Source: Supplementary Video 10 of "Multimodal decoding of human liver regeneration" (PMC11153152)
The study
The authors examine liver from patients with acute liver failure, and mice given an overdose of acetaminophen (APAP, paracetamol), which kills hepatocytes around the central veins. They ask how the liver repairs itself after this injury.

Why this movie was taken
It is one of several close-up intravital movies of the injured liver in living, anaesthetised mice, filmed between 36 and 42 h after APAP. In these Hep;tdTom reporter mice, a hepatocyte-specific virus (AAV8.TBG.Cre) switches on cytoplasmic tdTomato, so hepatocytes appear red; other cells are not labelled. Single panel, multiphoton microscopy. The label "Necrotic region" is at upper left. White arrowheads, at the same image positions in the first and last frames, mark places on hepatocytes that the authors want viewed. The methods give z-stacks of 40-50 µm every 10 min for 6 h; the printed clock here runs from 0 to about 4 h 39 min. Scale bar 5 µm.

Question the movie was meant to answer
What do hepatocytes beside the necrotic region do over these hours, if anything, in shape, outline and position?

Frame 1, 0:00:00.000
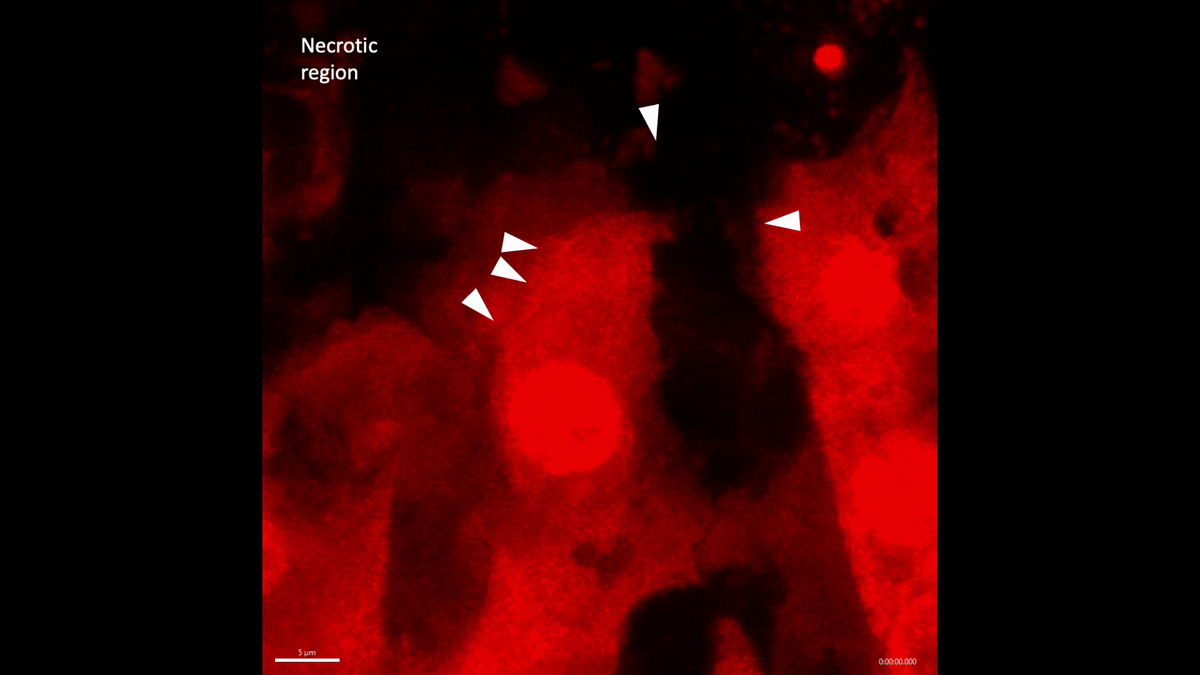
Hepatocytes normally stand in plates one cell thick, held together by junctions, with blood-filled sinusoids running between them toward the central vein. Those nearest the vein are rich in CYP2E1, which converts APAP into the reactive metabolite NAPQI. Once glutathione runs out, NAPQI damages their mitochondria and the cells die by necrosis (PMC11567147). Survivors must then restore the tissue by dividing, enlarging or moving into the gap, and this movie asks whether those at the border change shape or position.

At the start, 36 h or more after APAP, living hepatocytes meet the injury along an uneven front. The central cell keeps a continuous tdTomato-filled cytoplasm and a round nucleus about 9 µm across, brighter than the cytoplasm probably because tdTomato enters it and no organelles exclude it there. Its blunt end faces the necrotic region, and a dim, tdTomato-positive apron already reaches a few micrometres beyond it on the side away from the gap; this could be a thin extension of the cell or part of a hepatocyte at another depth. The neighbouring hepatocyte tissue already tapers to a point on that side. The unlabelled gap between them, roughly 10 µm wide, is probably a sinusoid, although unlabelled cells could occupy it. Farther out, a few faint patches and a small bright sphere are likely debris from dead hepatocytes. The border cells look intact, but one frame cannot show whether they are moving.

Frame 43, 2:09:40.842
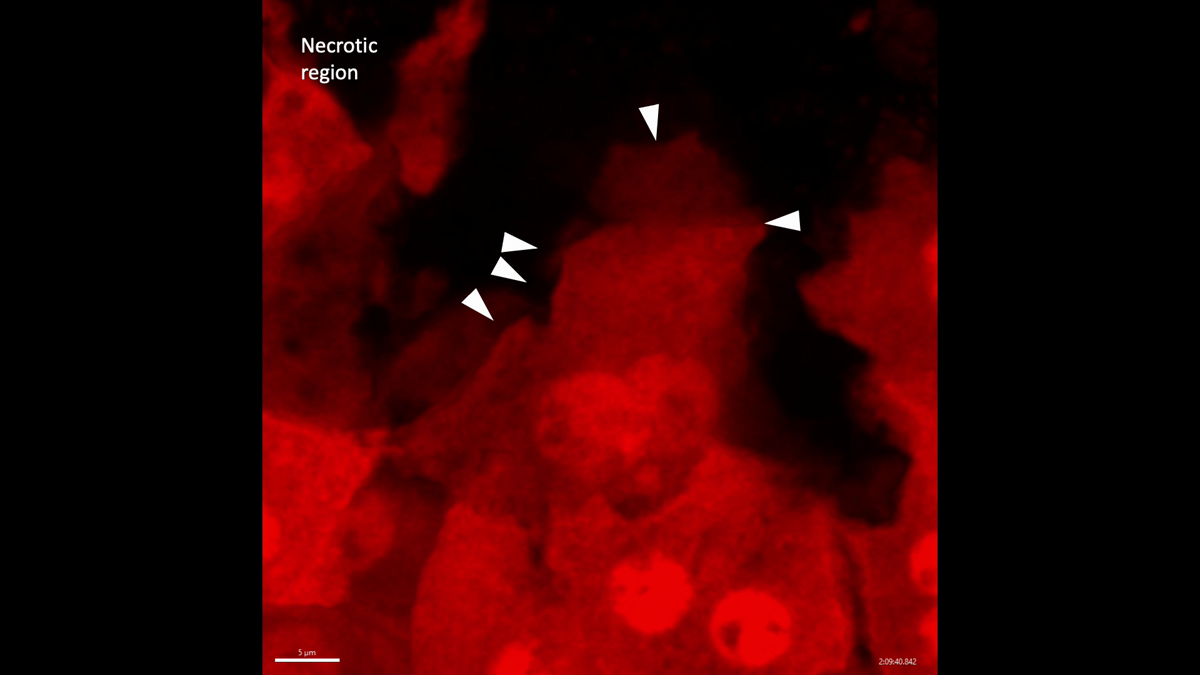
The border hepatocytes show new outlines, but little sign that their bodies are moving. A dim sheet ahead of the central cell, already faintly present, becomes sharply bounded and tapers to a tip about 7 µm beyond the brighter front. A thin, lamellipodium-like sheet would look dim in this way, because it fills only part of the optical section's depth, but another hepatocyte lying beneath would too. Most of the cell's sideways displacement is tissue drift, because neighbouring nuclei and debris shift with it in the first 20 minutes. The hepatocyte across the gap changes from a smooth side to an uneven, lobed one. Actin-driven ruffling, as in migrating epithelia, could do this; tdTomato cannot show actin.

Depth is the main alternative. Between about 1:00 and 1:20 whole hepatocytes and a second nucleus beside the central one appear abruptly, which growth or division could not do so fast. Distances from the front to the nucleus therefore cannot be compared across that step, and the second nucleus is not evidence of division.

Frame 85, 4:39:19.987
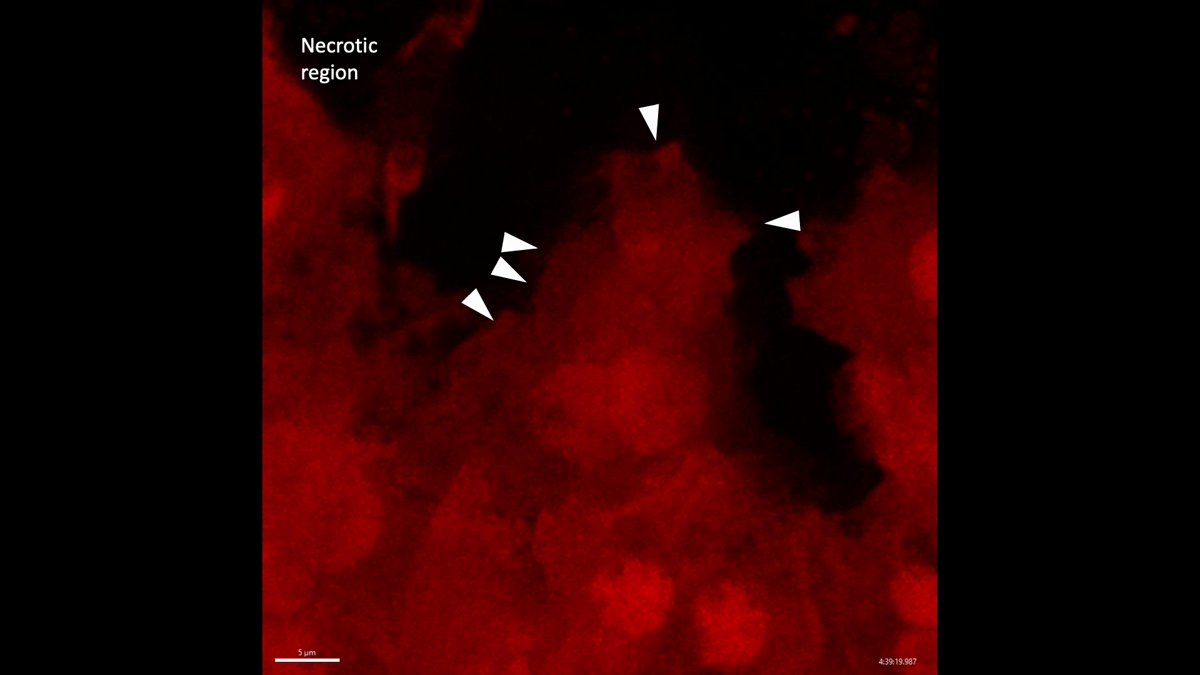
The border hepatocytes reshape their edges, but their bodies still show no clear advance into the necrotic region. By 2:40 the central cell's nearly straight flank has become scalloped, with a small cleft beside the tapered neighbour. The same change appears at the same time in a companion movie of these cells cut at another depth (Supplementary Video 11), so it is probably real reshaping of the membrane, fitting the ruffling the authors describe, not just refocusing.

The dim sheet ahead narrows by about 2:50, partly widens again by 3:20, drops out briefly at 3:30 and returns by 3:40. A distant hepatocyte process vanishes and returns with it, so the brief loss is probably a depth shift. By the end the sheet has roughly 0.6 of the body's tdTomato signal, against roughly 0.5 at 2:10, but a dim hepatocyte elsewhere gains on the body as much; differential fading could explain this without any inflow of cytoplasm. The tip ends no farther from the nuclei than before.

On the flank, the cleft largely fills by 4:39, while the hepatocyte across the gap extends a small lobe that narrows the gap's mouth. Farther back the gap stays open, and nearby nuclei shift together by 1-2 µm, indicating drift.

The study's other data describe a migratory, ANXA2-expressing hepatocyte state; these edges fit that, but do not demonstrate migration here.

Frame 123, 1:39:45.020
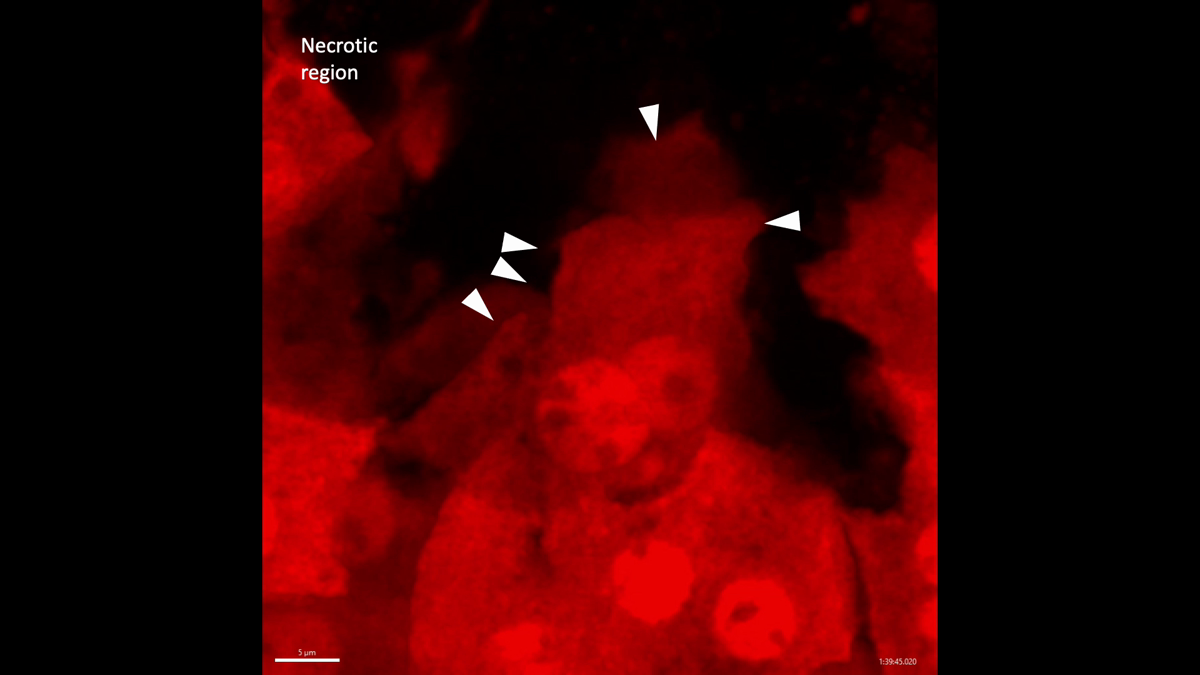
The clock has returned to zero and replayed to about 1:40, so the hepatocytes have not retracted or recovered their tdTomato: these are the same cells seen again before the later dimming.

This second look separates two changes. The hepatocyte across the gap still has a nearly smooth side at 0:20, but is finely notched by 0:50-1:00 and more deeply lobed by 1:30, so roughening starts before the most abrupt change in view. Over the same hour the central cell's brighter front broadens, from roughly 11 to 15 µm, mostly on the flank away from the gap, without moving farther from its nucleus. Both would fit local, actin-driven edge spreading without whole-cell migration.

They would equally fit a changing depth, because the tissue behind the central nucleus also differs by 0:50, and the small bright sphere in the necrotic region is lost by 0:40. From 1:30 to 1:40 the outlines barely change.

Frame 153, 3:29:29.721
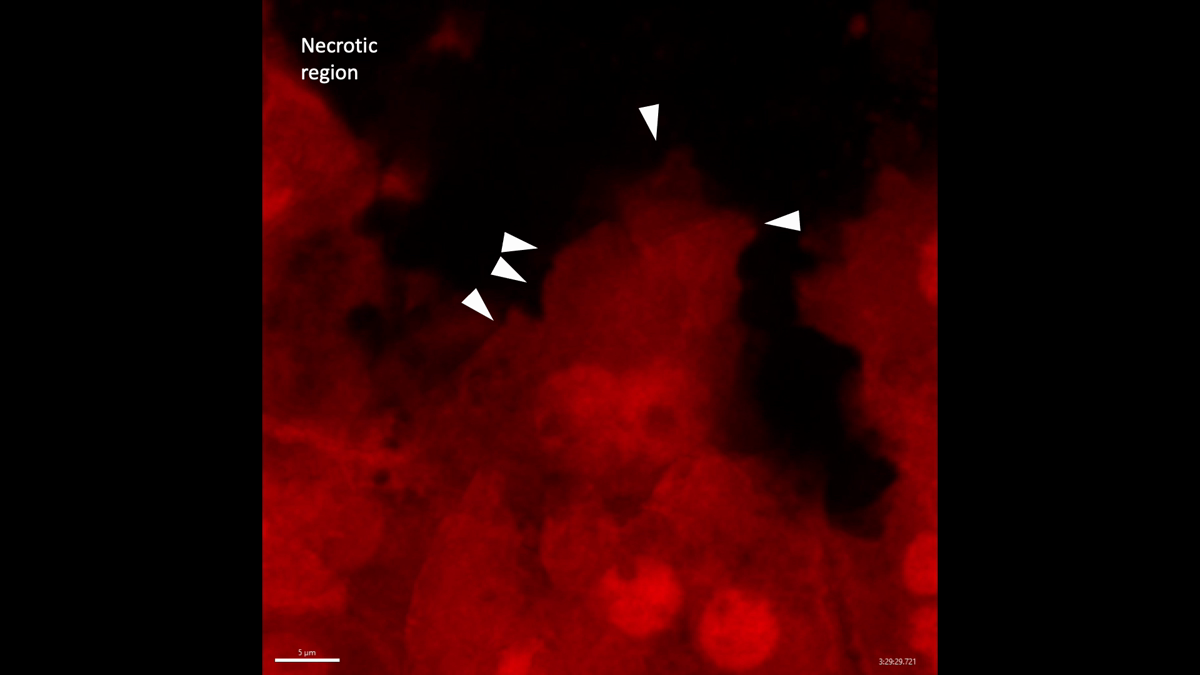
This replay, now covering 1:40 to 3:30, shows hepatocytes reshaping edges with no gain of territory. The central cell's flat front softens from about 2:20 and becomes rounded, while its flank beside the tapered neighbour turns from nearly straight to scalloped by 2:40, leaving a small cleft and a pointed tip. In a companion movie of the same cells cut at another depth (Supplementary Video 11), the flank is also straight at 2:10 and scalloped by 2:40. A simple refocus would not be expected to alter two depths in the same way at the same time, so this is probably genuine membrane ruffling. Actin and myosin acting on the cell cortex would be the likely cause, although neither is labelled.

The thin sheet behaves differently. It narrows at its base from about 10 to 7 µm by 2:50, partly widens again by 3:20, then abruptly shrinks at 3:30. Its tip ends about 1.5 µm closer to the large cell's nuclei behind, nearly all of it in that last step, just when a separate hepatocyte process in the necrotic region nearly vanishes. A depth shift therefore explains the apparent retraction best. Flank displacement of about 1 µm matches the nuclei's drift, so it is not spreading.

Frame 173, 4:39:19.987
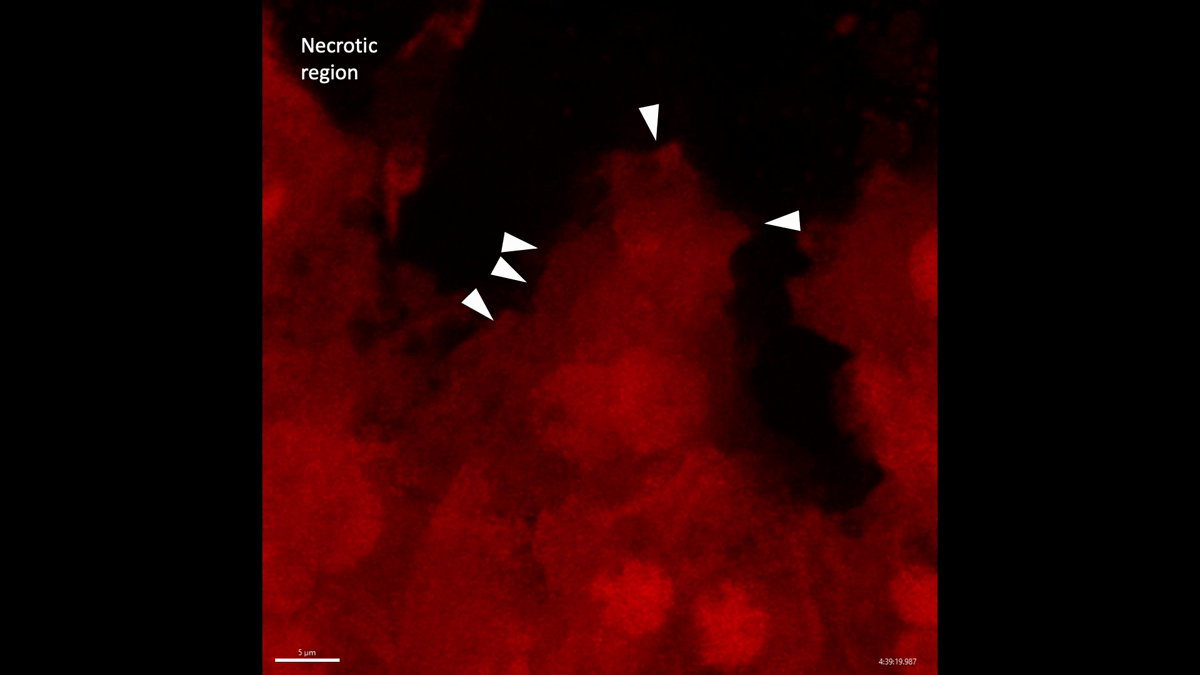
The central hepatocyte's leading edge looks fuller, but its body does not move forward and the filling is not shown to be active. Between 3:30 and 3:40 the protrusion brightens just as the separate process in the necrotic region reappears, so a depth shift probably explains that jump: it largely restores the width seen at 3:20. Afterwards the protrusion holds at about 0.6-0.7 of the cell body's tdTomato signal while the shoulder behind it merges away. Inflow of cytoplasm could do this, but a dim hepatocyte elsewhere at the border is also nearly as close to the body's brightness by the end, so the contrast between bright and dim cells is shrinking generally.

From about 4:20 the pointed tip broadens to a ragged front roughly 5-6 µm wide, and the flank notch mostly fills. Late actin-driven spreading could do both. In the companion movie of the same cells at another depth, however, the notch persists to the end, so it has not closed through the cell's full height. The tip's distance from the nuclei hardly changes. The wall across the gap shifts about as much as nearby nuclei, except for a small lobe at its mouth. No nucleus visibly divides, so migration and closure are not demonstrated.

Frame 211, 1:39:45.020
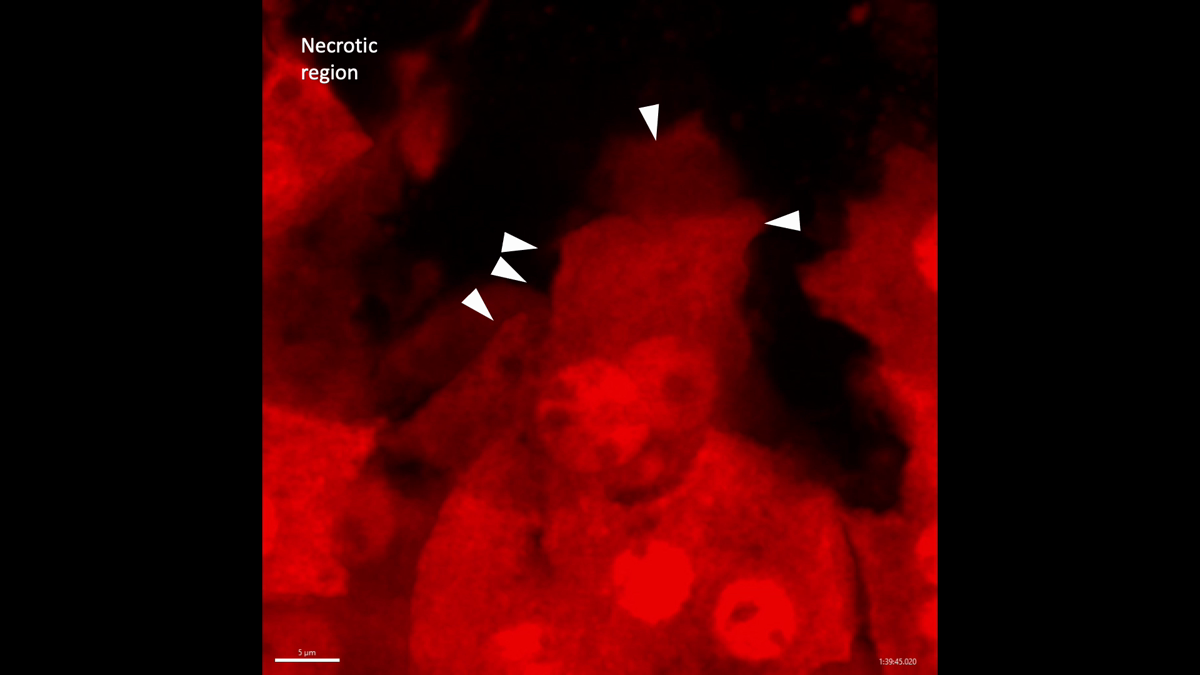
The clock has restarted again, so the hepatocytes have not changed back; this is the first 1:40 seen once more, and it mainly tests earlier readings. Two hepatocytes deserve attention. The central cell holds two touching nuclei from 1:20-1:30, and a large hepatocyte behind it also seems to hold two. In one mouse study just over half of hepatocytes were binucleate (PMC5671579), so paired nuclei here probably reflect that rather than recent division. Dark spots within them are probably nucleoli excluding tdTomato.

The unlabelled space behind the central cell first opens into the gap beside it by 0:20, then narrows, and is replaced by hepatocyte cytoplasm by 1:20-1:30, leaving a thin cleft along the large cell's flank. Whole cells and nuclei appear with it, so a different level of the plate probably came into view; it is not closure.

The sheet's sharpening, the front's broadening and the first notches across the gap all come between 0:20 and 0:50, when the bright debris sphere also disappears, so depth could explain much of them.

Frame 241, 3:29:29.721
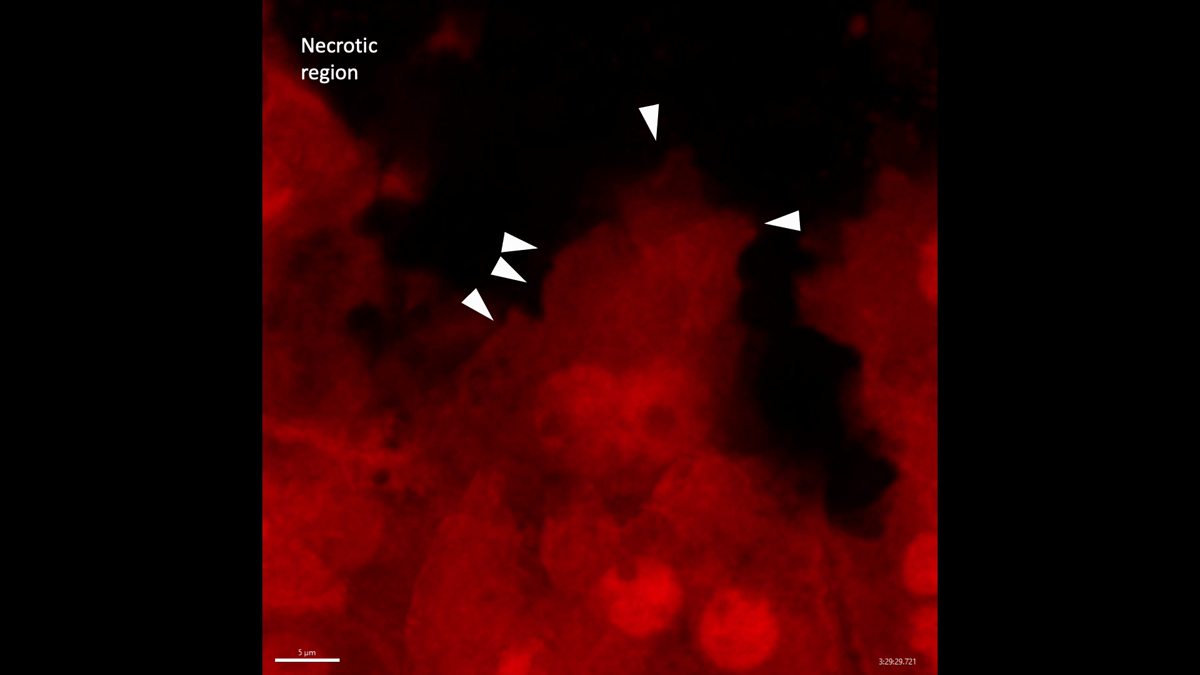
The clock has begun another replay, now at 1:40 to 3:30, and the border hepatocytes still hold their ground while their outlines change. The large cell behind the central one gives the best check on depth. Its two nuclei stay separate and show no sign of dividing, but their nucleolar profiles change, and the ring-like void in one is gone by about 2:20, so the imaged level probably moved through them. Over the same period its angular contact with the central cell becomes a rounded dome.

Deeper in the tissue, the dark space between the tapered hepatocyte and the cell behind it fills with tdTomato by about 2:20, leaving only small dark spots by 3:30. The cells may be pressing together, or cytoplasm from another level may have come into view.

Slow refocusing can look as gradual as cortical contraction, so gradual change alone proves little. The cleft and pointed tip beside the tapered cell are better evidence for real reshaping: they persist from about 2:40, and the same cleft stands beside the same cell at another depth in Supplementary Video 11.

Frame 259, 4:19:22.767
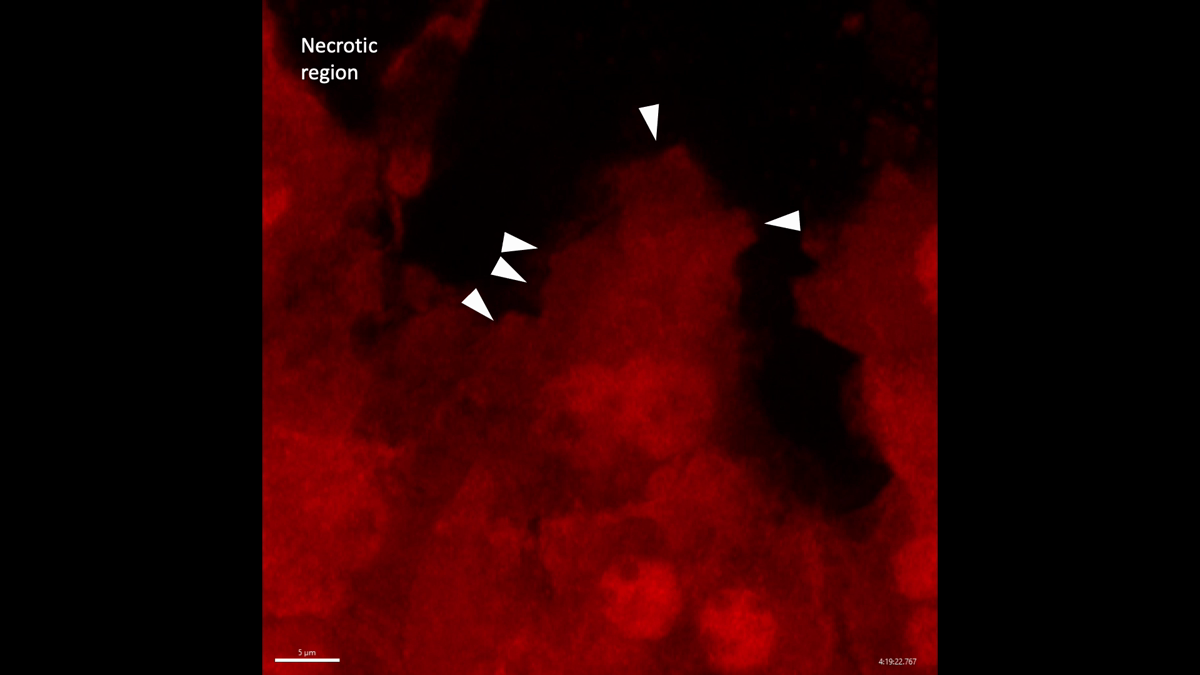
The border hepatocytes keep their ground while the central cell's front becomes a continuous slope. Its rounded shoulder, still distinct at 3:30, blends into the protrusion by about 4:00, but the tip stays essentially where it was. Cytoplasm may be filling the thin sheet, though the paired nuclei blur and brightness differences between hepatocytes shrink over the same period, so depth and fading could contribute. In a companion movie of the same cells at another depth, the front keeps its position and a plain rounded outline, with no sheet ahead of it.

In the necrotic region, the separate tdTomato-positive process reappears by 3:40 with a rounded end, from which a thin tail reaches toward the border tissue, faint at 3:40 and clear, about 4 µm long, from 4:00. It then stays in place, so it is probably part of a hepatocyte mostly outside the imaged plane, with no sign of crawling.

The tapered cell's tip blunts and the cleft beside it widens while its oblique boundary with the dimmer tissue beside it disappears, so depth affects their appearance here. Both nevertheless persist at the second depth, so they are probably real features of the cell edge. The gap's closed end hazes over by about 2 µm, probably also from depth, so closure is not shown.

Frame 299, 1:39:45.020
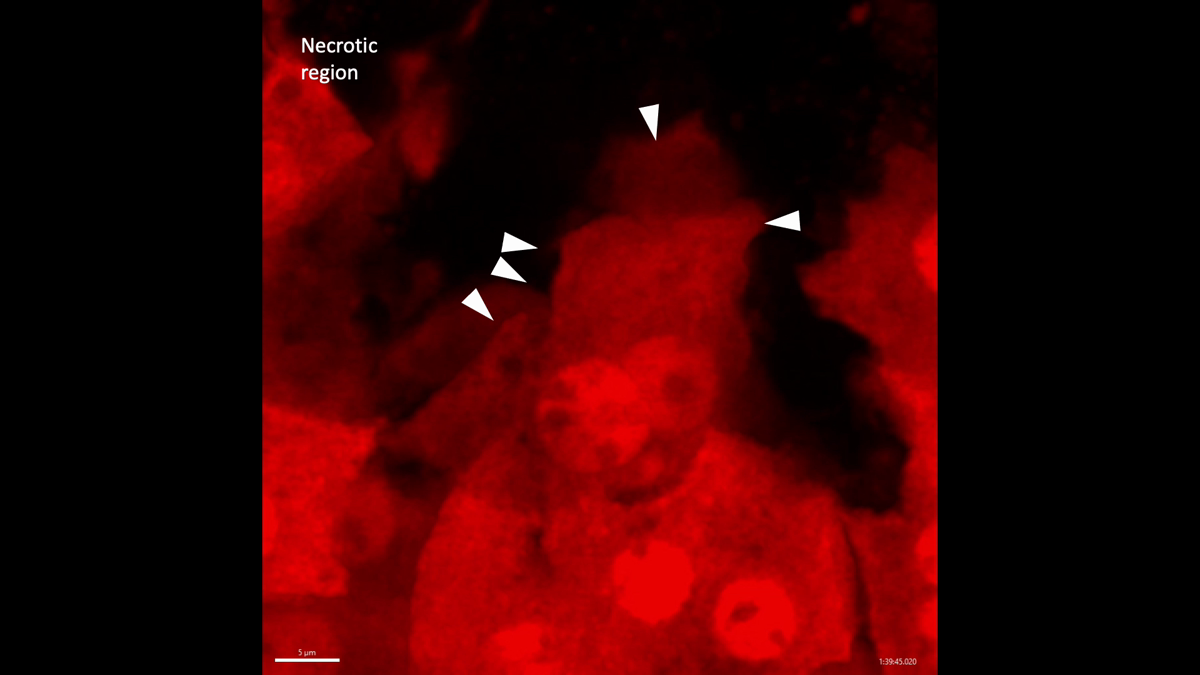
The border hepatocytes have not reset themselves: the clock has restarted, so this is the first 1:40 again, with no new biological time. The useful cells now are those at the rear of the gap beside the central hepatocyte. At 0:00 a dim bridge of tdTomato-filled cytoplasm joins the central cell's base to the hepatocyte across the gap. By 0:20 that bridge ends in a point short of the far wall, leaving the gap continuous with the unlabelled space behind it. By 0:50 dim cytoplasm spans much of that opening again, and by 1:30 the large two-nucleus cell occupies the area.

Such a reversal is probably the imaged level passing through a branched space between plates, rather than a cell retracting and re-extending. The joined spaces modestly support my guess of a sinusoid, though no vessel or blood is labelled. Migration remains unshown.

